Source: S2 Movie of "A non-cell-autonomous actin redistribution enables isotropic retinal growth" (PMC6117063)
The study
The authors measure cell and tissue size and shape in 3D in the developing zebrafish retina between 20 and 48 hours post fertilization, to ask how a curved pseudostratified epithelium behaves as it proliferates and grows. In this tissue cells span from the apical to the basal side, and all divide at the apical side.

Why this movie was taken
It is part of the basic description of proliferation, and an example of the data used to measure division angles. A live embryo of the line Tg(actb1::HRAS-EGFP), with no stated treatment, is filmed at 35 hours post fertilization with a light sheet microscope. The EGFP (gray) labels cell membranes. Single panel, looking onto part of the curved apical surface, so cells appear in cross-section, both mitotic and interphase. According to the methods, the horizontal image axis is the temporal-nasal axis of the tissue. The clock is in h:min and runs from 00:00 to 01:31 over about 14 distinct frames. Scale bar 10 µm.

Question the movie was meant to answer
How are cell divisions oriented within the plane of the epithelium?

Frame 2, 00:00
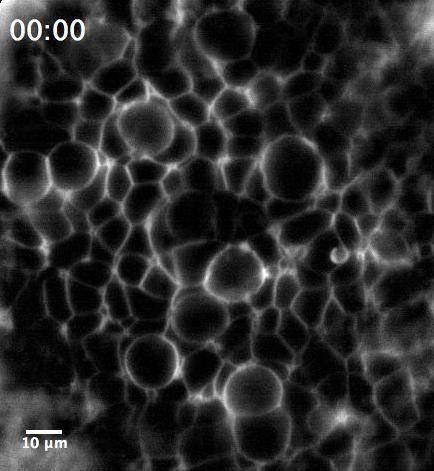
The retinal neuroepithelium is a single layer of elongated progenitors, each reaching from the apical surface, which faces the retinal pigment epithelium, to the basal side. Nuclei are staggered in depth, so interphase cells can stay slender apically. In this tissue, nuclei move to the apical side before mitosis. There the cell rounds up as its actomyosin cortex stiffens, giving the spindle room, and then divides. HRAS-EGFP marks the plasma membrane, so chromosomes and spindles are invisible, and division direction must be read from cell elongation, furrowing and daughter position. The question is whether divisions share an axis, for instance temporal-nasal, or point in all directions within the plane, which would bear on whether oriented division could bias tissue growth.

At 35 hours the epithelium is actively proliferating: about ten large, rounded cells roughly 15 µm across, probably mitotic, are scattered among polygonal interphase profiles about half to two-thirds their width, with no obvious clustering. None shows a clear furrow yet. Two touching round cells at one end of the temporal-nasal axis could be new daughters or simply neighbours in mitosis; only their history could tell. I call that end temporal, which is an assumption, since the source names the axis but not its direction; division angles do not depend on it. A small, bright membrane ring among interphase cells may be a bleb or cell fragment. Because the surface curves, cells are cut at different depths, so profile size alone cannot stage them.

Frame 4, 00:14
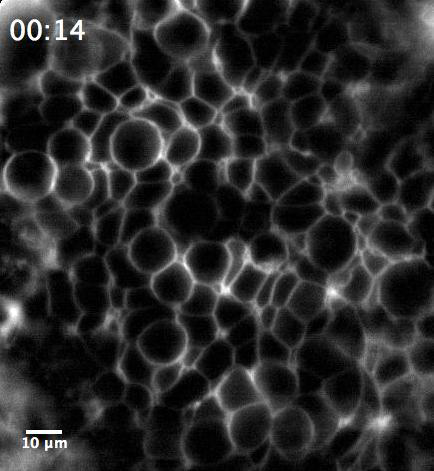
At least half of the rounded progenitors went through anaphase and cytokinesis within 14 minutes, confirming that they were mitotic. Three had already split by about 00:07, while the one at the top of the field had elongated, probably in anaphase. Their axes range from nearly along temporal-nasal to nearly perpendicular, with diagonals between, so these few divisions share no single direction.

The touching cells at the temporal edge are now resolved: only one split, giving two smaller daughters stacked across the temporal-nasal axis, while the other stayed round. They were therefore neighbours in mitosis, not sisters. The touching pair at the bottom gave four profiles, most simply two divisions roughly along temporal-nasal.

Daughters lie side by side in the apical plane, suggesting spindles parallel to the surface; in other epithelia cortical LGN/NuMA pulls on astral microtubules to hold them so. Meanwhile large round cells have appeared on the nasal side, probably newly arriving for mitosis.

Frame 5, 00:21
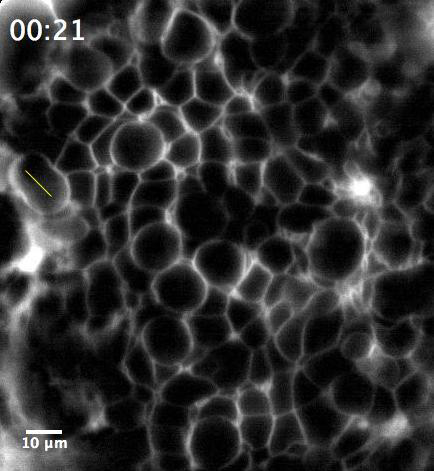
The mitotic progenitor at the temporal edge has left its round phase and entered anaphase. It was round for at least 14 minutes, then within about 7 minutes stretched into an oval without a visible furrow. The authors' line marks its division axis, about 45° to temporal-nasal. Its neighbour had just divided nearly perpendicular to temporal-nasal, so even touching cells did not share an axis. Probably sister chromatids have separated, and the elongating spindle and relaxing polar cortex are lengthening the cell before RhoA-driven actomyosin closes the equator.

The neighbour's two daughters have lost their round outlines and become small, angular profiles like interphase cells, as have several of the recent daughters at the bottom of the field. This suggests that cortical tension falls and the daughters fit back among their neighbours within minutes. Several central cells are still round, and one has widened, either rounding further or cut nearer its equator; they probably await anaphase.

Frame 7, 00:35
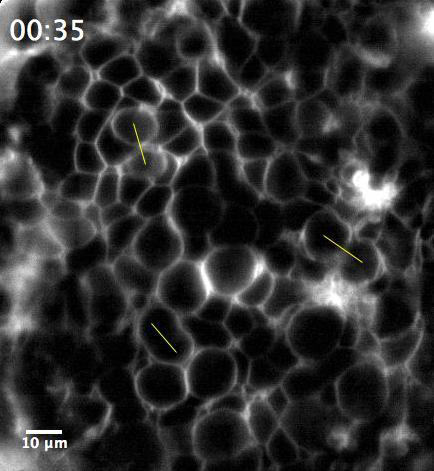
Two more progenitors have divided and a third is dividing, all along different axes. The one near the temporal side and the one on the nasal side were still round at 00:28. By 00:35 each has become two daughters, so anaphase and most of furrowing took about 7 minutes or less. A third, among the central cells, is oval and slightly waisted, probably late anaphase as its actomyosin ring begins to constrict. The marked axes lie about 75°, 35° and 50° from temporal-nasal. All lean the same way, but three cells cannot establish a bias, and earlier divisions ran close to temporal-nasal.

The temporal-edge cell that was in anaphase had split along its marked axis by 00:28, so its elongation predicted where its daughters lay.

Supply continues: two neighbouring profiles below the central anaphase cell, irregular and elongated at 00:21, had rounded up by 00:28 and widened to about 14–15 µm by 00:35. Each is as wide as a mitotic mother, so they are probably separate progenitors entering mitosis, not sisters. Touching central cells remain round while their neighbour divides, so anaphase onset looks cell-autonomous.

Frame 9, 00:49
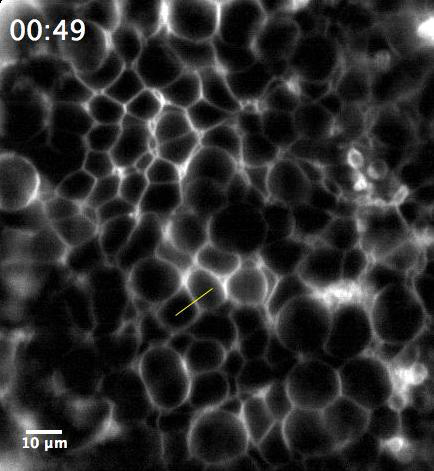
The central progenitors now leave mitosis in quick succession, and their axes break the common lean of the last three. The marked cell was still round at 00:42. By 00:49 it had two daughters on an axis about 35° from temporal-nasal, tilted the opposite way. Its bright neighbour probably also divided, along a diagonal nearly at right angles, and the round cell just above them probably split close to temporal-nasal by 00:42.

The two progenitors that rounded together between 00:21 and 00:28 time the process. Both were still round at 00:42. By 00:49 one had two daughters stacked nearly perpendicular to temporal-nasal, and the other had stretched the same way, probably in anaphase. With 7 minutes between frames, mitosis from visible rounding to division therefore took between 14 and 28 minutes. Their near-synchrony may reflect shared entry time and similar mitotic duration, rather than signalling between them.

The top temporal daughters have already become angular. A cluster of mother-sized round cells on the nasal side suggests further entries into mitosis, though a shifting optical plane could add some.

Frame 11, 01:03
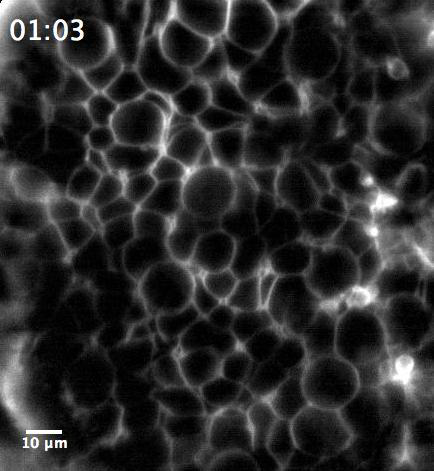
The progenitor stretched at 00:49 completed division along that long axis: by 00:56 it had two daughters about 65° from temporal-nasal, confirming the anaphase reading. A nasal progenitor also split, about 50° from temporal-nasal and leaning the same way. Two more round cells, the large central one and one in the nasal cluster, lost their round profiles between 00:56 and 01:03. Smaller profiles lie in their places, but they cannot be paired as sisters: at the central site one is rounded and may be a separate progenitor displacing the large cell from the plane, so I read no axis from either. Elongation alone can also mislead: the nasal divider's round neighbour widened at 00:56 but was round again at 01:03, probably deformed by changing contacts.

New progenitors replace those leaving mitosis. Among small interphase profiles on the upper temporal side, one had rounded by 00:56 and was larger by 01:03, with a neighbour flattened into a crescent beside it. Rising cortical tension and osmotic pressure probably drive this rounding and push neighbours aside. Two others rounded or enlarged centrally and nasally. The round cell temporal to the 00:49 division, which swelled from about 11 to 14 µm between 00:42 and 00:49, has not divided after 14–21 minutes, within the range set by the earlier pair.

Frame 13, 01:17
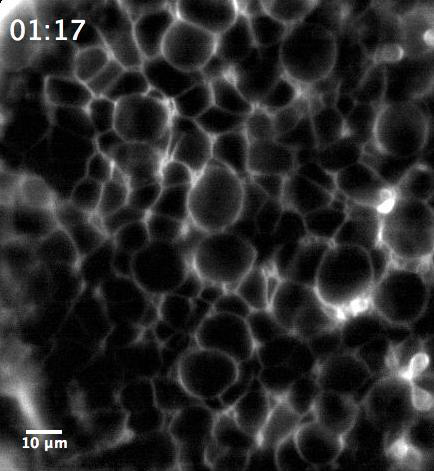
Several progenitors leave mitosis while others round up to replace them, so the mixture of axes persists. At the top, one round cell shows a one-sided notch at 01:10, probably a cleavage furrow, and two smaller profiles side by side, nearly along temporal-nasal, by 01:17. The top temporal cell stretched by 01:10, and two small profiles stacked diagonally now lie in its place, probably its daughters. A nasal progenitor lengthened about 50° from temporal-nasal by 01:10, probably in anaphase, but its daughters cannot be paired confidently among the crowded profiles. The round cell temporal to the 00:49 division also lost its profile by 01:10, perhaps by dividing, while the cell beside it rounded up.

The central cell that had enlarged by 01:03 has become oval, almost perpendicular to temporal-nasal. This may be anaphase, though only daughters would confirm it. Just below, the rounded profile first seen at 01:03 grew from about 12 to 15 µm within 7 minutes. That is about twice the volume if spherical, so it is most likely a separate progenitor entering mitosis rather than a newborn daughter. Two touching cells farther down also widened and rounded.

The upper temporal cell that rounded by 00:56 remains undivided after at least 21 minutes. That needs no special delay: in control zebrafish retinas, mitosis from rounding to two daughters averaged about 29 minutes, with a maximum of 36 (PMC3814721).

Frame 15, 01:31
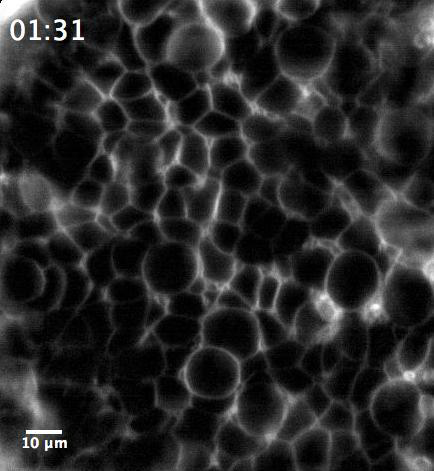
Three progenitors divide by 01:24, and their axes lie about 85°, 5° and 70° from temporal-nasal, so neighbouring divisions in this field still share no direction. The upper temporal cell finally split, about 21–28 minutes after it was first seen round. The cell below the central one also divided.

The large central cell settles the doubt about its shape: its oval, nearly perpendicular to temporal-nasal, was not anaphase along that axis, because within 7 minutes it lengthened along temporal-nasal instead. Neighbours probably deformed it, or its spindle turned before anaphase; the membrane label cannot distinguish these. By 01:31 a straight, bright membrane probably separates its daughters.

The three sites now hold small, angular profiles, consistent with rapid loss of mitotic tension. The two touching cells farther down remain round, and a profile beside them has enlarged, probably entering mitosis. The cell temporal to the centre that rounded by 01:10 is also still undivided.

Across the movie, the 14 axes marked by the authors cover the whole range: three lie within 30° of temporal-nasal, six between 30° and 60°, and five beyond 60°. Eleven lean the same way, but this is no more than chance could give with so few (Rayleigh test, p about 0.2). Strict alignment is unlikely; excluding a weak bias needs pooled angles from many cells.

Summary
The retinal neuroepithelium grows as elongated progenitors round up at the apical surface, divide there and return their daughters to the layer. At 00:00 about ten rounded cells lay among smaller interphase profiles, and at least half had divided or entered anaphase by 00:14. Divisions then continued across the field: the temporal-edge cell stretched at 00:21 and split by 00:28, two more progenitors had divided and a third was in probable anaphase at 00:35, several central cells divided by 00:49, and others up to 01:24. New cells rounded up throughout, so mitotic cells were still present at 01:31.

Two progenitors went from visible rounding to division or probable anaphase in 14–28 minutes, the 7-minute interval setting the limits. Another, not yet round at 00:49 and divided by 01:24, took 21–35 minutes. Both fit the mean of about 29 minutes in control zebrafish retinas (PMC3814721). Stretching and splitting took roughly 7 minutes, and daughters soon became small and angular. This fits a stiff mitotic cortex that gives the spindle room and then relaxes, although actomyosin and spindles were unlabelled. Daughters mostly lay side by side, so these divisions probably added cells within the apical plane.

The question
Divisions pointed in many directions within the plane, with no obvious common axis. Touching cells at the temporal edge divided about 45° and nearly perpendicular to temporal-nasal (00:14–00:28). Three divisions leaned the same way at 00:35, but the marked division at 00:49 tilted the opposite way, and its neighbour probably divided almost at right angles to it. At 01:24 the axes lay about 85°, 5° and 70° from temporal-nasal. Of the 14 axes the authors marked, three lie within 30° of temporal-nasal, six between 30° and 60°, and five beyond 60°. Eleven lean the same way, which so small a sample cannot tell from chance (Rayleigh test, p about 0.2).

The movie answers partly: it argues against strict alignment in this patch. It cannot exclude a weak bias, because the divisions are few, some daughter pairings are uncertain, and a single view of a curved surface hides tilt. Pooled 3D angles from several embryos are needed.

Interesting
First, cell shape did not always predict division axis. The large central progenitor was oval nearly perpendicular to temporal-nasal at 01:17, then lengthened along temporal-nasal by 01:24. Neighbours may have deformed it, or its spindle may have turned. In the fly wing disc, spindle angles to the tissue plane vary widely before anaphase and predict division poorly until then (PMC4958339). I am fairly sure of the shape change, not its cause. Spindle and membrane labels, with neighbour ablation, would test this.

Second, rounded progenitors often touch, as in the nasal cluster at 00:49 and the cells below the centre at 01:31, and one pair rounded together between 00:21 and 00:28. They could be sisters with matched cycles, or chance neighbours in a crowded layer. My confidence is low. Lineage tracking and comparison with randomized positions would distinguish these.

Third, small bright membrane rings and clumps recur on the nasal side, from one ring at 00:00 to several at 00:49. They could be apoptotic fragments, blebs or processes of another cell, and light damage is possible. Their presence is clear, their identity is not. A caspase or annexin V reporter, a macrophage label and lower light dose would help.

